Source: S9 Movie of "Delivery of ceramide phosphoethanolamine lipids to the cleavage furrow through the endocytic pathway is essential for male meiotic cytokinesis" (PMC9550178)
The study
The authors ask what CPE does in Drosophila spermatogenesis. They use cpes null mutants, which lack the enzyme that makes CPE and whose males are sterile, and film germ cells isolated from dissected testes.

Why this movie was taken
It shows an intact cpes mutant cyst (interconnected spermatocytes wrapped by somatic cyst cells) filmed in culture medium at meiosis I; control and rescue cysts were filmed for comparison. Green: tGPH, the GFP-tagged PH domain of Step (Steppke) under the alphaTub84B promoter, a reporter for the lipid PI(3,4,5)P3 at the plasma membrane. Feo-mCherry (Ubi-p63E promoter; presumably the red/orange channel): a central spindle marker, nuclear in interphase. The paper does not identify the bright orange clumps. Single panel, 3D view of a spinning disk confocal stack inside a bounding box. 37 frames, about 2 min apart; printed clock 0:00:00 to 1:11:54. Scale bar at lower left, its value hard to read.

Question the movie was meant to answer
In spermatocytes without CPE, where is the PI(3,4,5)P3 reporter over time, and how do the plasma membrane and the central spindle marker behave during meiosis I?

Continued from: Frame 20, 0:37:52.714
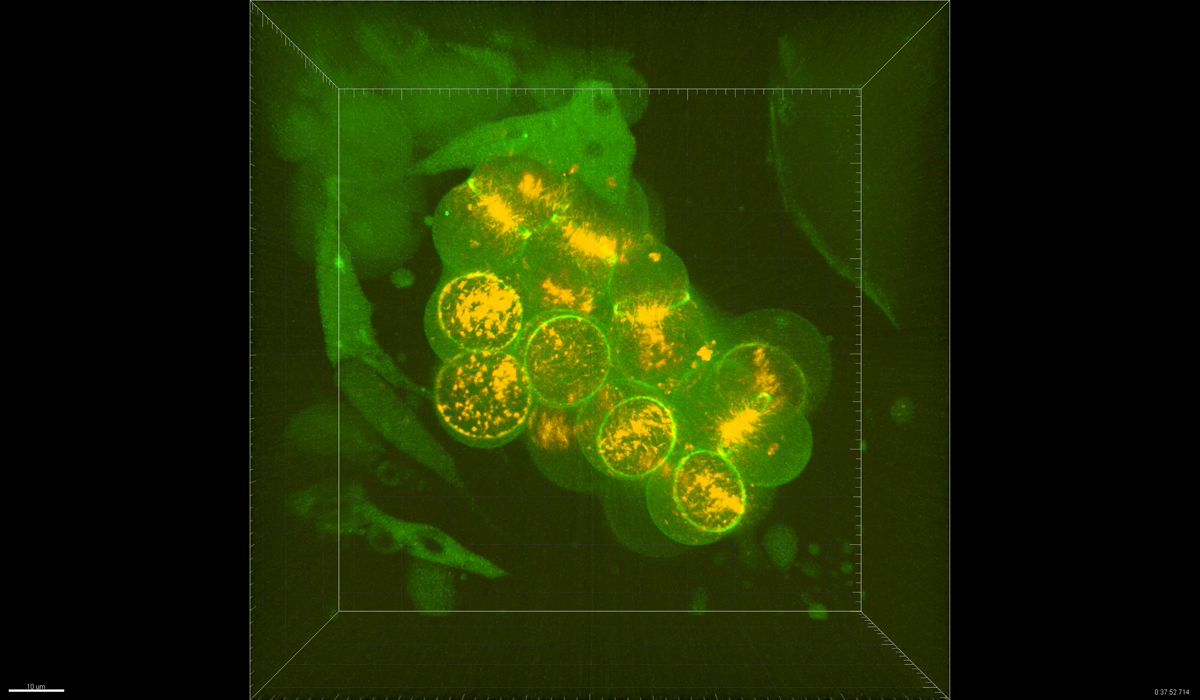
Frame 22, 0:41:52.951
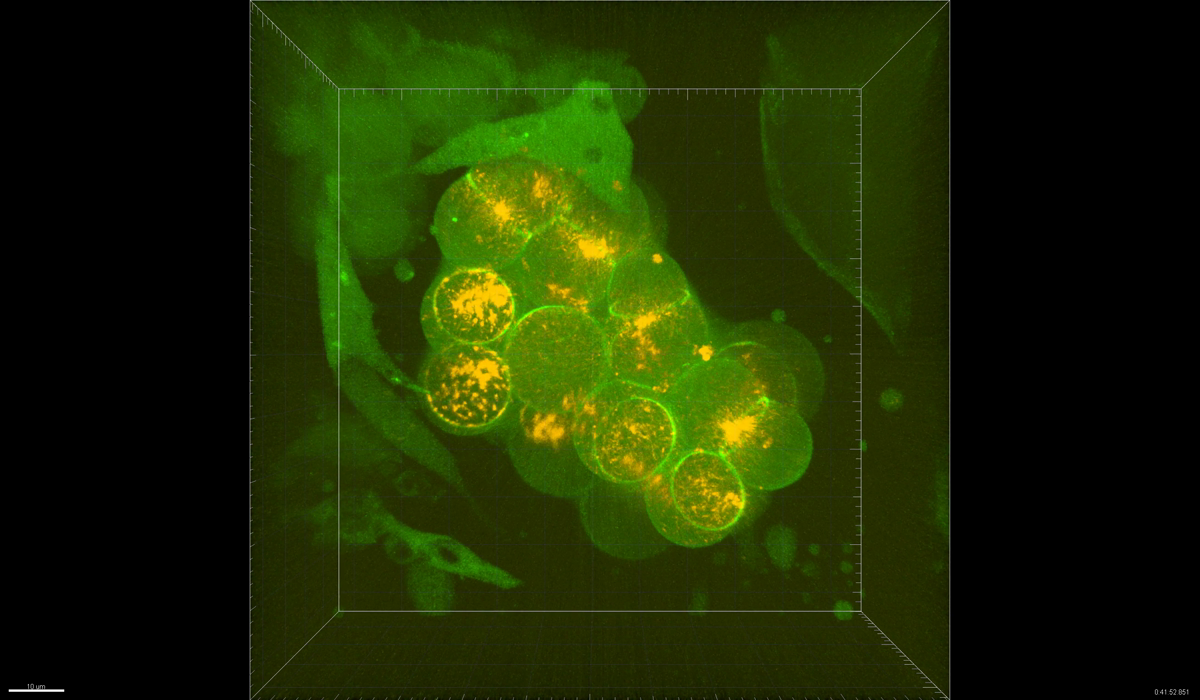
Furrow regression is now clear in the upper central spermatocyte and probably beginning in its lower central neighbour. The first cell's tGPH ring widens by a further 20% or so in 4 minutes, faster than it ever narrowed. Its Feo dots dissolve into a fine haze and its tGPH rim fades to a partial arc. The neighbour repeats this more mildly, widening by about 5% as its Feo fragments and its rim thins.

In side-on cells, Feo shrinks to central tufts while the flanking tGPH points stay about as far apart or spread slightly. The midzone is therefore collapsing inward without pulling the membrane along. PI(3,4,5)P3 probably outlasts cortical Feo but does not by itself hold the furrow.

The two flank cells still narrow, by roughly 4% and 10%, and keep dense Feo; the lowest ring has stalled as its Feo thins. Because late cells still ingress while advanced ones reopen, failure probably comes at a set stage after anaphase onset, perhaps when midzone–cortex links are lost, though falling Feo could also follow normal exit.

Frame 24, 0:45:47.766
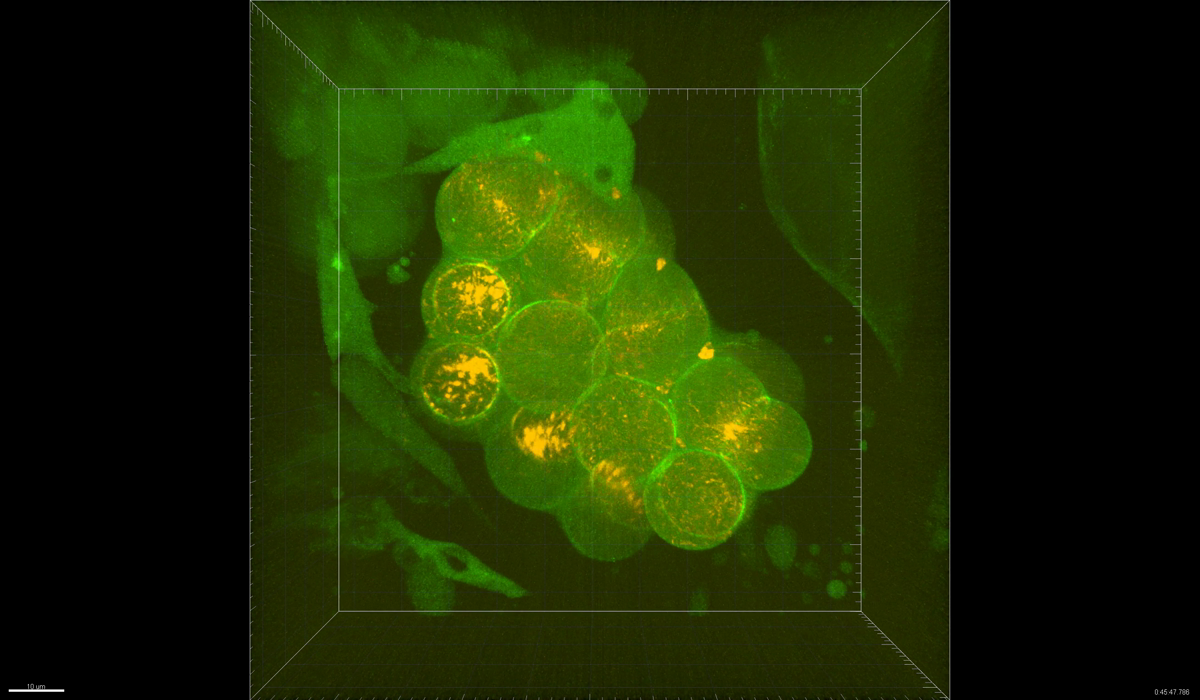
Furrow regression is now sweeping through the leading spermatocytes, and it is much faster than ingression was. The lowest cell, stalled at 41:52, reopens within about 4 minutes: its tGPH ring widens markedly, fades and nearly meets the cell outline as its Feo breaks into scattered fine fragments. The lower central cell finishes the same course, while the upper central one, already open, barely widens further. In a side-on neighbour the notch flattens by 45:47, leaving one smooth outline around what were two lobes, with only a thin Feo trace between them.

The furrow's bright tGPH points disappear as those notches open, so PI(3,4,5)P3 enrichment probably disperses with the furrow, though unfolding of membrane would also dim it. One side-on cell still keeps its notch, tGPH point and a shrinking Feo tuft.

The late flank cells still narrow, by roughly 4% and 10%, with dense Feo. The upper one's peripheral Feo is thinning, however, as it did in sisters before they failed. This strengthens the stage-dependent failure idea.

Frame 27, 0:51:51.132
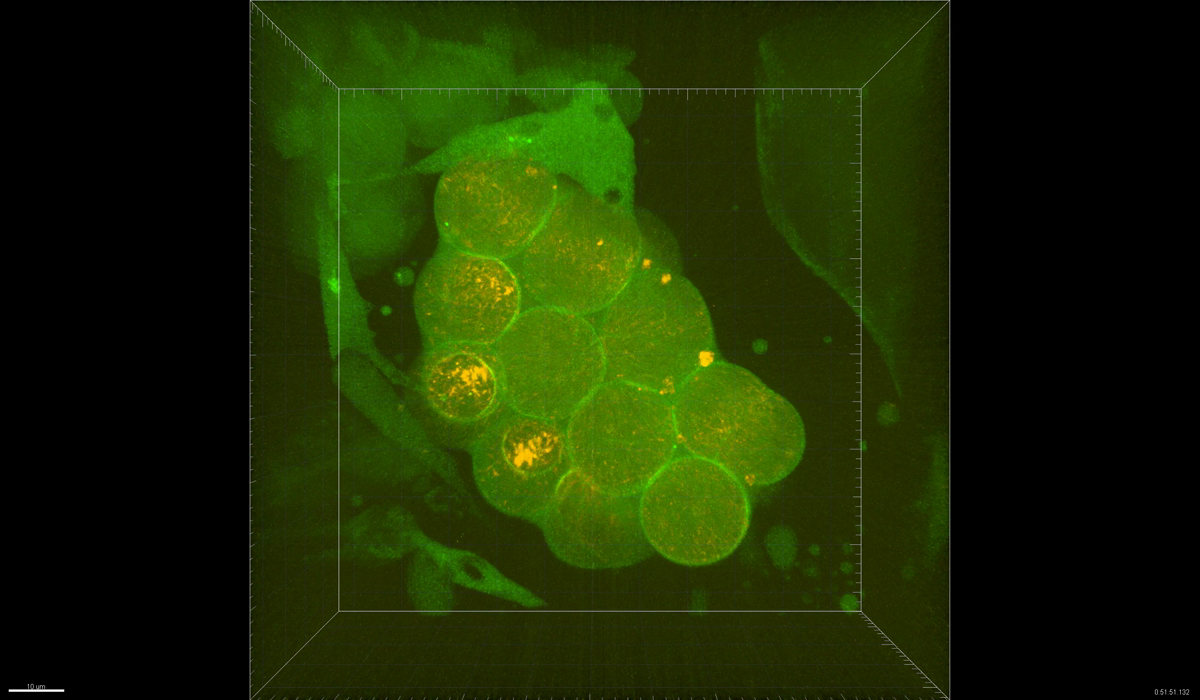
Furrow regression is now almost complete in the leading spermatocytes and has reached the late flank. The upper flank cell, still narrowing at 45:47, stalls, then reopens: its tGPH ring widens by about a quarter and nearly joins the cell outline as dense Feo breaks into fragments. Loss of peripheral Feo came first here too, strengthening the idea of failure at a set stage after anaphase onset, though sequence alone does not prove that lost midzone-cortex links cause it.

Two neighbours on that flank keep clumped Feo and still constrict. One ring shrinks by roughly 10%; the other is about half its cell's width, the deepest constriction so far, although this cell is also turning. CPE loss therefore does not block substantial ingression.

In the last side-on leader, the Feo tuft scatters and the equatorial tGPH point vanishes as its notch flattens to a shoulder. Reopened cells keep tGPH around their outlines, brightest at contacts, so the reporter stays membrane-associated while its equatorial focus disperses. They are probably becoming undivided, binucleate cells, but nuclei are not yet visible.

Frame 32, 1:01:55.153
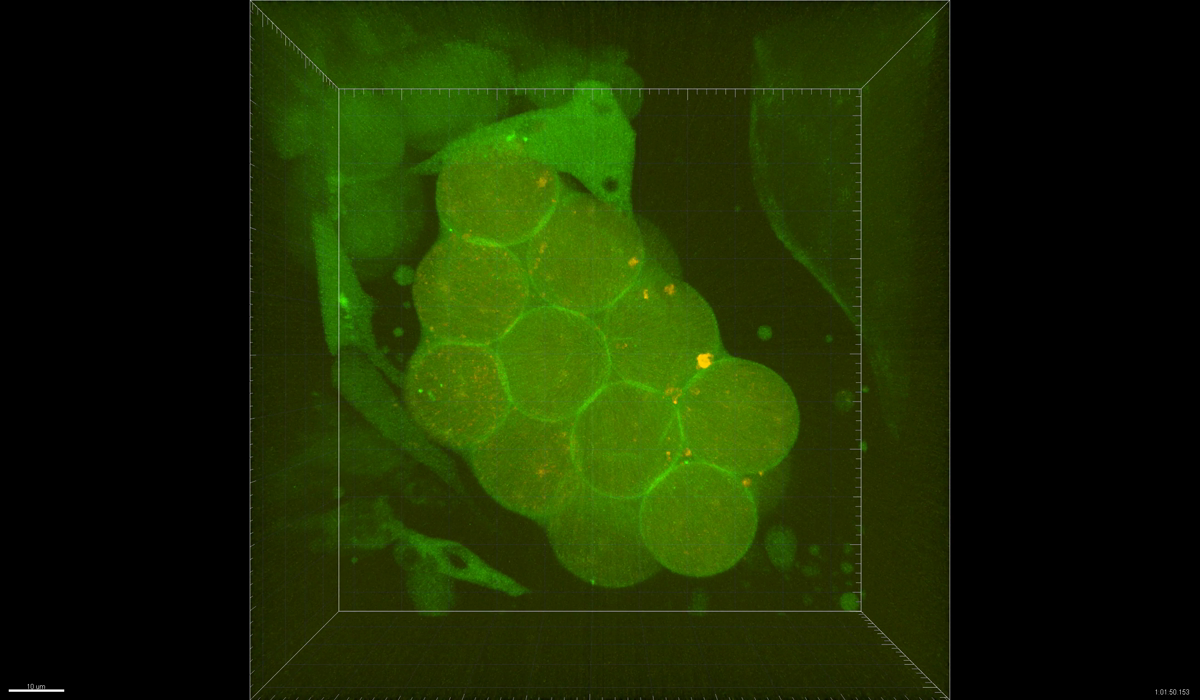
Every clearly visible spermatocyte has now lost its furrow, so cytokinesis has failed across the visible cyst. The last two constricted cells, on the late flank, reopen over roughly 6 to 8 minutes. Their inset tGPH rings widen, fade and merge with the cell outline by about 59:49, and their dense Feo clumps break into scattered specks. Even the deepest furrow was therefore reversible, which points to failure of stabilisation or continued ingression rather than initiation.

That deepest ring appears to widen by 53:50, while Feo is still heavily clumped inside. Complete midzone loss is thus not needed first, though links to the cortex may already have gone.

tGPH remains on the rounded outlines, strongest at contacts, with no equatorial focus. Small tGPH points in one reopened flank cell could be endocytosed membrane or surface debris. Feo has no clear nuclear signal yet, so undivided, binucleate cells remain an inference.

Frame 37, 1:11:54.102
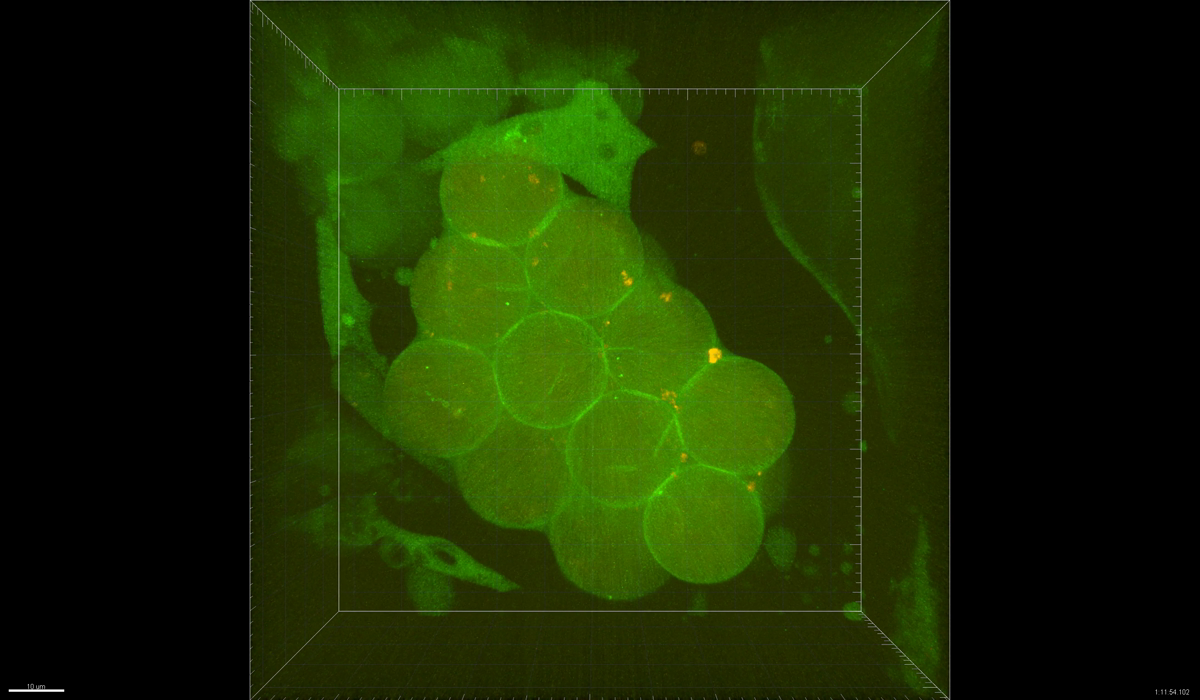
Cytokinesis failure looks stable: no spermatocyte starts a new furrow in these 10 minutes, and the cells stay rounded and undivided. The flank cell that failed last relaxes further, rounding and widening by roughly 10% as it bulges away from its neighbours. The last Feo specks in the late cells fade into haze, so the remaining overlaps are probably disassembling, although bleaching may contribute. Feo shows no clear nuclear signal, so two nuclei per cell are still not demonstrated.

tGPH stays on the outlines, strongest at contacts, without an equatorial focus. Thin, straight tGPH streaks gradually become clearer in several cells, often near contacts, including a V-shaped pair in a lower central cell. They lack obvious Feo, so they are unlikely to be new central spindles. They may be folds of surplus membrane left by regression, internal membranes, or contacts with deeper cells seen edge-on. In the last cell to fail, small tGPH points persist and partly align, perhaps as furrow remnants.

Overall, without CPE these cells built midzones and furrows with probable PI(3,4,5)P3 enrichment, but could not keep them.

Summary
In male meiosis I, antiparallel microtubules form a central spindle that helps position and support a contractile furrow, while membrane lipids must let the furrow advance and stabilise. Without CPE, this cyst started the programme but did not complete it. Spermatocytes were rounded and unfurrowed at 0:00. Feo moved onto filaments in a central pair by 3:42, and in the last clearly visible sisters by about 17:51, as expected for staggered anaphase onset. The filaments gathered into belts that compacted into plates and rings. Furrows crept inward from roughly 18 to 22 minutes, with tGPH concentrated at the equator; the leading equators stalled at roughly 70 to 80% of their starting width. From 37:52, leading cells lost peripheral Feo while equatorial tGPH persisted, then reopened within minutes. Late flank cells kept constricting, one ring reaching about half its cell's width, but also regressed by about 1:00. At 1:11:54 every clearly visible spermatocyte was again rounded and undivided, with Feo mostly haze and tGPH around the outlines.

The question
TGPH starts around the whole plasma membrane (0:00), probably concentrates at the ingressing furrow (27:58 to 37:52, reaching about twice the free outline in one side-on cell), then loses that focus as furrows reopen (41:52 to 59:49) while staying on the membrane. PI(3,4,5)P3 enrichment is therefore probably possible without CPE but is not maintained. Edge-on or folded membrane could also brighten the rim, and no separate membrane marker corrects for this. The membrane clearly furrows and regresses. Feo clearly forms organised midzones (17:51, 29:55), then fragments and disperses (45:47 onward).

The control cyst with the same reporters sets this in context. Its furrows close to narrow bridges within about 45 minutes, a sharp tGPH collar stays around each bridge while Feo fades, and tGPH stands out more from the cytoplasm even before furrowing. The rescue cyst also divides. Feo lasts about as long in control as in mutant cells, roughly 40 to 50 minutes, so an early midzone loss is not the obvious difference; slower ingression and an unstable furrow are. This compares one cyst per genotype, and display scaling may differ.

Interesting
1. Midzone and furrow uncouple. In side-on cells at 37:52, Feo withdraws inward while equatorial tGPH stays put; yet the deepest ring widens by 53:50 with Feo still clumped. In a second cpes mutant cyst with a myosin reporter, myosin rings stay bright as Feo fades and the rings then open, so loss of myosin does not come first. When centralspindlin is depleted, by contrast, the myosin ring disappears as the furrow regresses (PMC4029619). Weak anchoring of the ring to membrane, or too little membrane, could explain this; exocyst mutants, which lack membrane addition, also constrict minimally and regress (PMC4631508). The sequence is moderately certain, the cause is not. Test by imaging tubulin, myosin and a membrane dye together, and by cutting peripheral microtubules with a laser in controls.

2. Failure seems to follow a clock set in each cell. Early and late cells alike begin to reopen roughly 34 to 40 minutes after Feo first appears on their filaments, although their onsets differ by about 15 minutes. Midzones may dissolve on a normal exit schedule before the slow furrow is narrow enough to hold. The timing is fairly clear; the explanation is a guess. Test by aligning many cells to anaphase using a chromosome marker, and by slowing mitotic exit.

3. Straight tGPH streaks without obvious Feo become clearer after regression (1:11:54). They could be surplus furrow membrane, internal membranes or deeper contacts seen edge-on. Similar, stronger lines cross control cells from the first frame, where they look like flat cell contacts, which favours the last reading. Their presence is fairly certain, their identity unknown. Test with single optical sections, a general membrane dye, an ER marker and electron microscopy.

